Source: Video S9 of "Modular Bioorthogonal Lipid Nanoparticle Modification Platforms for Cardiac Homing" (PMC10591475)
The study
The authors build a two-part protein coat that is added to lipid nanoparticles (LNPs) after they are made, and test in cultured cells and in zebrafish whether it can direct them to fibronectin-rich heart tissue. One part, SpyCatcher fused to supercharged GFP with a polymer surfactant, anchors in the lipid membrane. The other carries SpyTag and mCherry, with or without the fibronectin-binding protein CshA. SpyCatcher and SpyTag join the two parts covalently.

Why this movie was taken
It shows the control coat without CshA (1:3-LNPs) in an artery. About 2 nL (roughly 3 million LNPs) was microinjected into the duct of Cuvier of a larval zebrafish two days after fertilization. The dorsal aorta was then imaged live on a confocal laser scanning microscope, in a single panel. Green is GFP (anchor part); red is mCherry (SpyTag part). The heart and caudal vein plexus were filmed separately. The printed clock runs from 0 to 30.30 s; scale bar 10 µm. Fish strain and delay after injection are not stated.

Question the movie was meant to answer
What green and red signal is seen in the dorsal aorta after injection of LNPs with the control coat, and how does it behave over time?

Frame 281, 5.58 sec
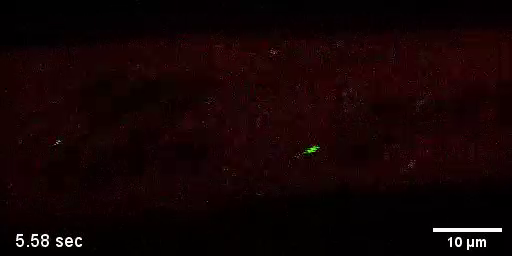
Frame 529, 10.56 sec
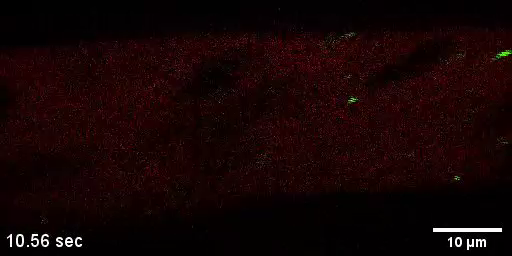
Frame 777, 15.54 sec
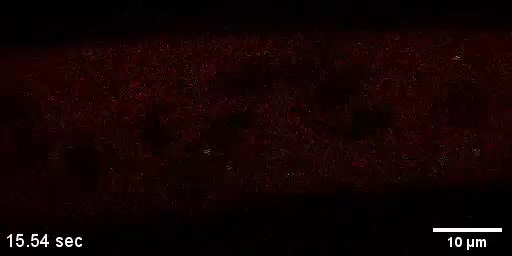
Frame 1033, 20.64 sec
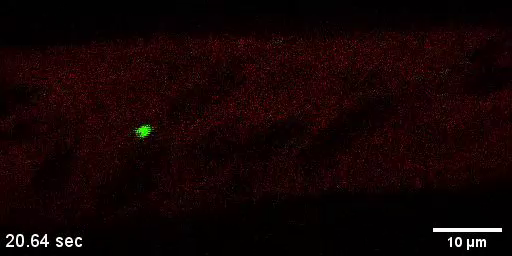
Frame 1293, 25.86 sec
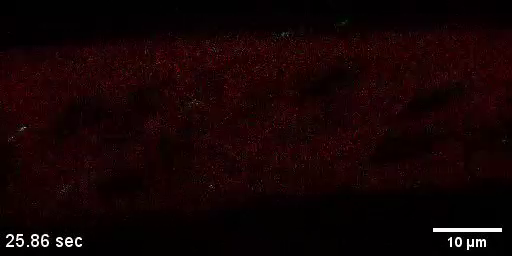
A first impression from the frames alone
Rare circulating cells appear filled with GFP anchor, suggesting blood-cell uptake of control-coat LNPs. Seen: a few GFP-filled bodies about 5-13 µm across travel at the local flow speed. The last has a brighter interior region and a compact edge spot over two successive steps. The kymograph also records a broad GFP crossing at about 3.1 s. Known: phagocytes in fish blood engulf cationic liposomes, and supercharged GFP tends to bind anionic cell surfaces. Inference: a small subset of blood cells, possibly phagocytes, carries much of the visible anchor, so untargeted LNPs may be lost to circulating cells rather than to aortic wall. Their rarity among many dark cells argues for a specific cell type. Alternatives are an autofluorescent or transgenic cell, or a large anchor aggregate.

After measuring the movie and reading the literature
Rare cell-sized green bodies in fish aorta
In one 30-second movie of a young zebrafish artery, four cell-sized green bodies flow past after injection of control-coat nanoparticles, but nothing in the movies shows whether they are blood cells that took up the material or clumps of the material itself.

What would decide this finding cannot be run on these movies: there is no nuclear or membrane marker, no lipid label, no reporter fish and no uninjected sibling. Cell identity and uptake are therefore untested, and phagocytes are unsupported.

What is seen is real. Injected nanoparticles can leave the blood by entering cells or by clumping, and the first reader proposed the first from cell-sized green bodies in the aorta. All four reported bodies are there. Among 1183 green objects (median 2.2 µm2), six detections from four bodies measure 41-95 µm2, and nothing lies between 21 and 41 µm2. The last body is followed over three kept frames, moving 19 then 23 µm per 0.06 s, turning, and keeping its inner patches and satellite spot. The bodies are filled, without a rim and without a clear nuclear hole. Their frames carry 15% of the above-threshold green, so they do not hold most of it.

They recur in 1 of 5 other movies opened: S10, the same coat in the vein plexus, has about five, several rounded and about 8 µm across. The aorta movies of the targeted coat (S6) and the anchor alone (S12) have none. S13, the anchor alone in the vein, does reach similar areas at the same threshold, but as bright cores with halos or faint crescents. S9 and S10 may be one fish.

Several results speak against uptake by cells. No nuclear void is seen; the largest body exceeds the 99th percentile of blood-cell shadows, though those are undersized; and mCherry is not clear beyond bleed and plasma. In S10 one event, over two frames, shows a double loop about 18 µm across made of a green ribbon, then a strand and a grape-like clump. Very large green material of non-cell shape therefore circulated with this coat. The supplement says coated LNPs clump, and the LNPs were made at tenfold density. In the same animal, published liposomes formed large aggregates crossing the aorta and also entered resident macrophages.

I put cells or fragments carrying the anchor at about 45%, anchor/lipid assemblies at 40% and host fluorescence at 15%: no confident choice. The paper mentions only 'granular GFP fluorescence in circulation' and shows puncta in Figure 6. What is left as new is an unremarked feature of one coat's movies, of a kind already known.

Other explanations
1) Large anchor/lipid assemblies (about 40%). For: S10 frame 1270 shows a double loop about 18 µm across made of a ribbon roughly 1.5-2 µm thick, and frame 1273 a strand with a grape-like filled clump (219 and 139 µm2), not shaped like a normal blood cell; the supplement text says coated LNPs tend to clump, and the injected LNPs were made at tenfold density; no nuclear void; circulating liposome aggregates in the zebrafish aorta are published. Against: gap between puncta and bodies in S9; several bodies look alike and rounded; the ribbon is one event (2 frames) and could itself be a torn cell or a fibrous strand.
2) Transgenic or autofluorescent host cells (about 15%). For: filled green including any nucleus, no clear red, strain not stated, no uninjected movie listed. Against: none in S6 or S12, and no stationary green cell in the S10 mean projection; but fish may differ.
3) Decoding or display artefact (<1%): one body persists over three kept frames.

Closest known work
Nearest, opened: PMC7371701. Same: 2 dpf zebrafish, large circulating liposome aggregates crossing the dorsal aorta as intensity spikes, and liposome uptake by blood-resident macrophages confirmed in mpeg1:GFP fish. Differs: cationic photoswitched liposomes, CHT-resident macrophages, no protein anchor. Left as new: only that filled cell-sized bodies and one ribbon appear with this particular coat. PMC8384253 (opened): endogenous EVs move independently of blood cells in DA/CHT; intravascular macrophages may capture them; no flowing filled cells in the passages read. PMC9665412 (abstract only): polymer nanoparticles evade macrophages; fibrillar aggregates localise in the caudal vein. PMC4557285 (abstract only): polymer-surfactant proteins attach to stem-cell membranes.

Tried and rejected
Colour ratio as a test of LNP origin: red/green excess of bodies (median 0.09) is below that of puncta (0.22-0.36), but green-only S12 puncta give 0.24-0.49, so red is mostly bleed or display and cannot decide. Rim test: bodies filled, no rim; the test does find a rim on the S10 loop (60,94,49,25,11), so it can detect one. Nuclear void: none clear, which goes against uptake but may be hidden by section thickness. Mean projection for stationary green cells: none. Size alone as a discriminator failed in S13, whose halos and crescents reach the same area. Not run: speed of bodies against neighbouring puncta; movies S5, S7, S8, S11, S14-S17 and S19 not opened (limit of five).

